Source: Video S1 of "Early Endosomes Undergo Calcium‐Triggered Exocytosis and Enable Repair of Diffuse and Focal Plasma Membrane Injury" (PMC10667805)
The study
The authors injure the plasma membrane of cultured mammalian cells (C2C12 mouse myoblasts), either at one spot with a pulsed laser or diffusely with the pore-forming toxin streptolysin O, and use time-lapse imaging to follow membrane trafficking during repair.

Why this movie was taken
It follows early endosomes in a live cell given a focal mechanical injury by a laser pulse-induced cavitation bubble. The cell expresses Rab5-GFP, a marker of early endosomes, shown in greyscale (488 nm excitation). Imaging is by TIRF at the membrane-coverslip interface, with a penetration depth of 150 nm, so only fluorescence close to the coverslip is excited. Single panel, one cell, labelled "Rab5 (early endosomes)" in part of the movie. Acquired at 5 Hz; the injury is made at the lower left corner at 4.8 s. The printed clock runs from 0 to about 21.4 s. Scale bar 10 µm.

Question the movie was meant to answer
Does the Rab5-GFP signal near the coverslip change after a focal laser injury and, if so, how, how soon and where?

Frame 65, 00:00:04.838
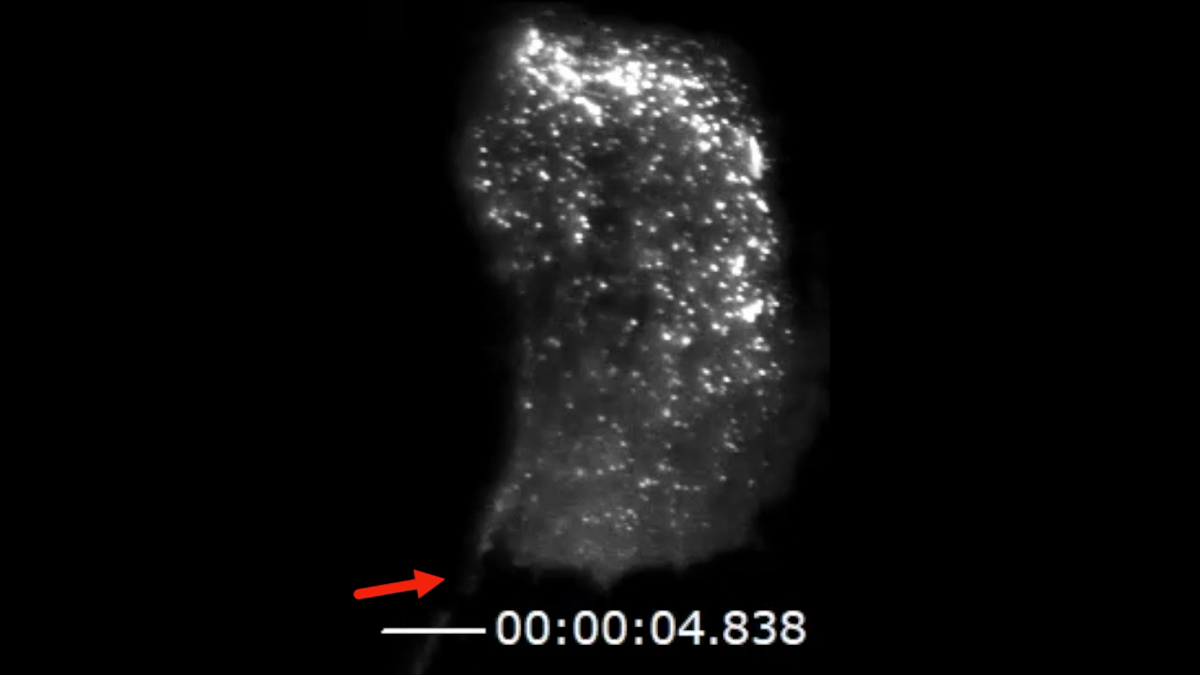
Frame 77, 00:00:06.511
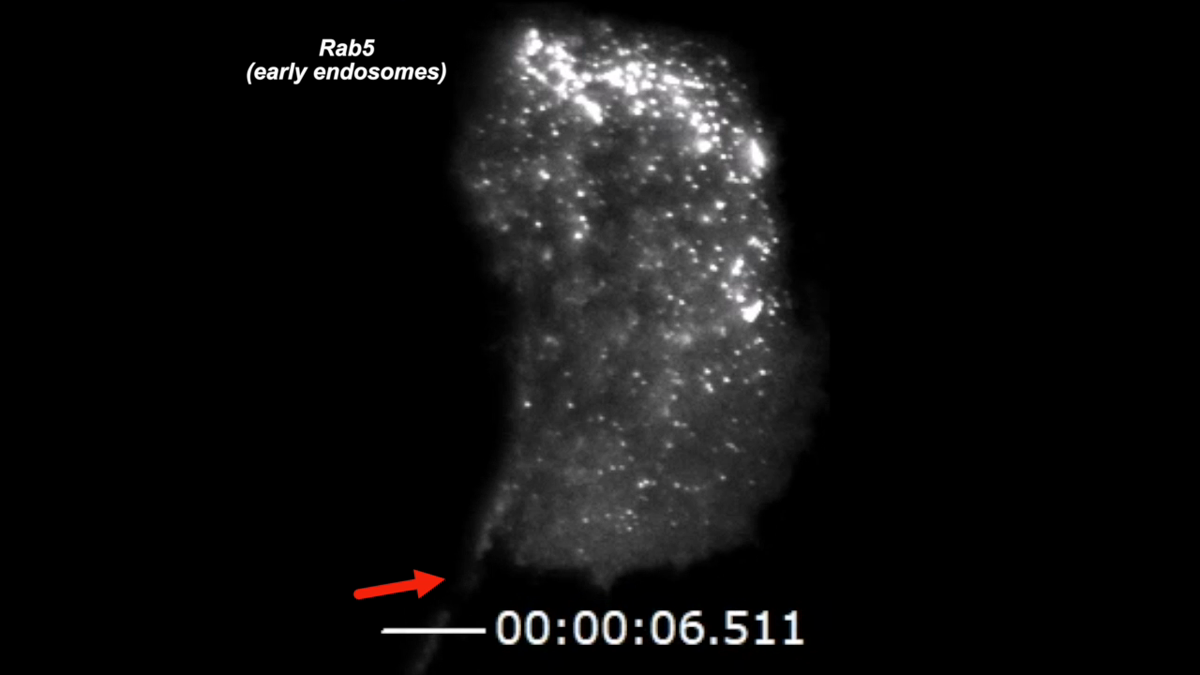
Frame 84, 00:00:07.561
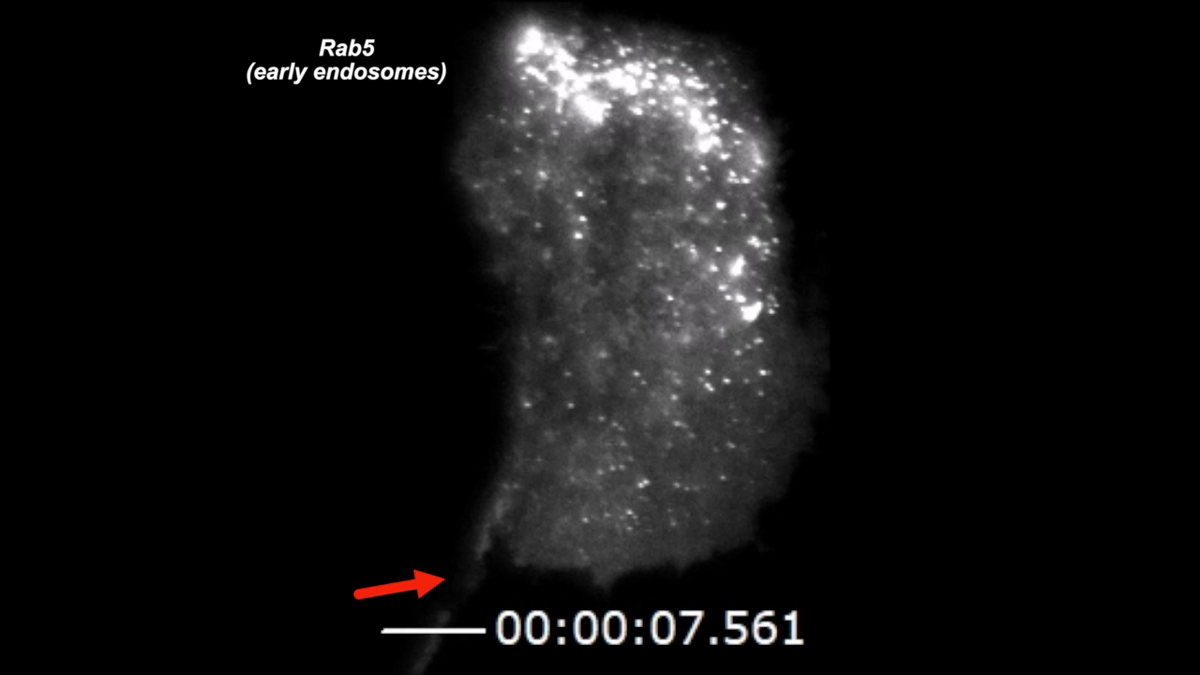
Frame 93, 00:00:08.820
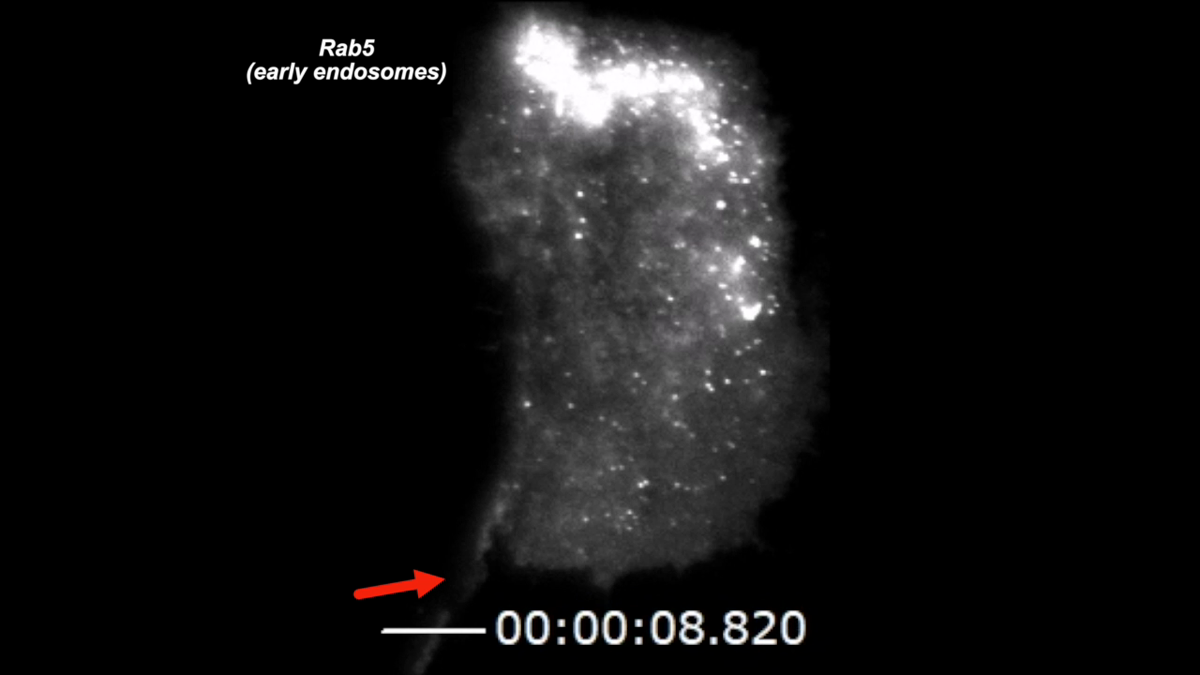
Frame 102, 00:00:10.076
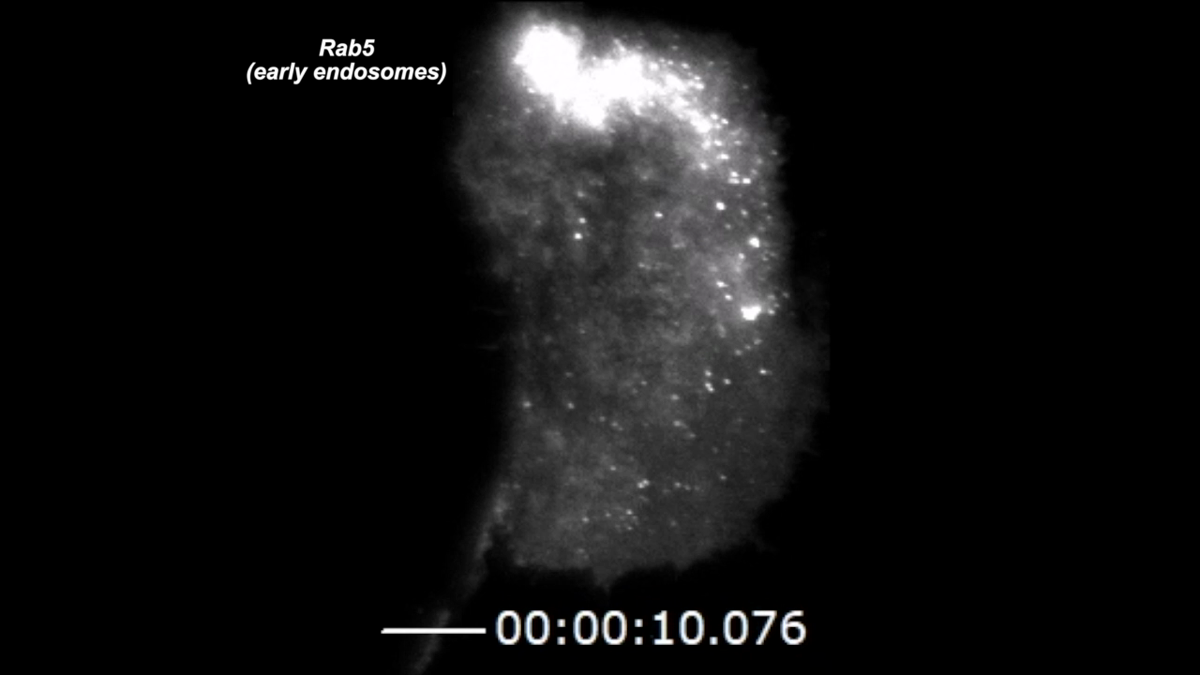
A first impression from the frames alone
Inverted survival: endosomes nearest the tear are lost least. Seen: a set of puncta beside the wound stays fixed and sharp to the end, while the distant lobe is nearly emptied. Earlier counts put loss at about 90% at 30-47 µm but about half within 20 µm. Diffuse Rab5 also fails to rise on the wound side. Established: calcium should be highest near a breach. Inference: loss does not simply scale with calcium. The response may have an optimum concentration, very high calcium may disable the machinery, local cytosolic factors may have leaked out, or endosome identity may differ along the cell. A caveat is that sensitive endosomes near the wound may have gone in the unfilmed 3 s, leaving resistant ones.

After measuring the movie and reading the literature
Endosomes nearest the wound go first, not last
In the one wounded cell filmed, endosomes near the wound only look safer because most had vanished in three seconds missing from the film; the few extra survivors lie mostly in one small patch 17-20 µm from the wound.

In the one wounded cell filmed, most Rab5-positive spots vanish after the laser shot. The first reader thought those nearest the tear survived best, hinting that very high calcium blocks release. One test came out against my own reading: counted from before injury, spots within 20 µm still survive somewhat more often than those at 30-47 µm (11/56 v 17/193, p=0.03), and the excess persists among spots matched for brightness (0.20 v 0.05). So the observation is partly right. The rule drawn from it is not.

Nearest the tear, within 10 µm, only 1 of 18 spots is left at 5 s and 1 of 18 at the end. Over the whole measured body, final survival does not trend with distance (rank correlation -0.07, p=0.19). Most spots in the nearest zone lay in the tail, which left the evanescent field, so some may have been removed mechanically rather than released.

Much of the apparent inversion comes from where counting starts. Filming stops at 1.9 s and resumes at 4.84 s. In that gap 71% of near spots were lost against 35% of far spots; afterwards, 16% against 58%. Counted from 5 s, near spots look four times as durable (7/16 v 14/125). The timing is an outward sequence: median half-loss falls inside the gap near the wound, then at 5.4, 6.1 and 6.7 s with increasing distance. A calcium wave would do this, but calcium was not imaged.

The rest of the excess is mostly one patch, 17-20 µm away, where 7 of 9 spots survive. Without it the figures are 4/48 and 17/193. Removing the best patch from both groups also leaves no difference (5/47 v 14/184, p=0.55), and a block bootstrap includes zero. But this was done after seeing the data, and the patch is exceptional in a scan test at only one of three thresholds (p=0.02, 0.10, 0.98). A real resistant group at 10-20 µm therefore stays possible, at about one in four.

Diffuse signal does not rise on the wound side in the filmed part, but a rise within the gap would have been missed.

The other movie has no wound, so the gradient cannot be checked there; it shows patchy survivors after ionomycin. The source paper shows this cell in Fig 3C; no distance analysis was found in Figs 2-5, the supplement text or the passages read. The nearest opened paper, in endothelial cells, found loss confined near the wound.

Verdict: surviving spots are real; inverted survival as a rule is an artefact of the missing three seconds, with one unexplained patch. Gap-free films of more cells are needed.

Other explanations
1. A real resistant zone at 10-20 µm, from endosome identity, attachment or lost cytosol (about 25%). For: 10/38 kept there v 17/193 far; excess after brightness matching. Against: disappears on removing one patch, also when the far group's best patch is removed too; block bootstrap includes zero; no overall distance trend.
2. Calcium optimum or machinery disabled by very high calcium (about 3%). Against: the <10 µm zone is among the most depleted (1/18); PMC10161044 found early-endosome loss confined near the wound. No calcium imaging here, so not directly tested.
3. Near loss in the gap is mechanical (bubble, tail leaving the evanescent field), not fusion. Likely within 10 µm (background 83 to 29), possible at 10-20 µm; cannot be tested in the unfilmed interval. If so, near and far loss differ in kind, and survival among only those able to respond near the wound is unknown.
4. Display, focus, compression: lateral shift about 1 px and stable; late grain inflates loose counts, so the strict test was used; frame 65 may carry ghosts, so frames 67-71 were used for strict 5 s counts. Axial focus change was not measured.

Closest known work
PMC10161044 (opened by keyword passages): laser-wounded HUVEC, early-endosome markers including GFP-Rab5 counted in concentric rings; about 60-80% disappearance, confined to the wound vicinity, within 10 s, calcium dependent. Same: loss is led from the wound. Differs: here, in one C2C12 cell, loss extends beyond 40 µm. What is left as new is only an unexplained surviving patch in one cell.
PMC10667805 (source, opened by passages): early-endosome exocytosis after focal injury, no distance analysis found.
PMC3776555, PMC4814109 (not opened; search abstracts only): lysosome exocytosis and caveolar endocytosis in repair.

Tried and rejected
Threshold counts of all puncta: late grain adds false puncta (total at DoG>4 rises 494 to 728). Loose local-maximum test: null hits 0.13-0.45; it gave no significant pre-injury-referenced difference at eight thresholds (OR 1.04-1.78) but a brightness-matched excess of 0.27 v 0.125 [0.054-0.214], and apparent high survival at 50-62 µm (10/18) that the strict test cut to 3/18. Loose-test logistic regression: distance -0.05 [-0.33, 0.25], brightness 0.48 [0.24, 0.76]. Left v right body at 30-47 µm: 0.29 v 0.30. Arbitrary origins: nearest-50 survival 0.04-0.20 by direction, so position matters whatever the origin.

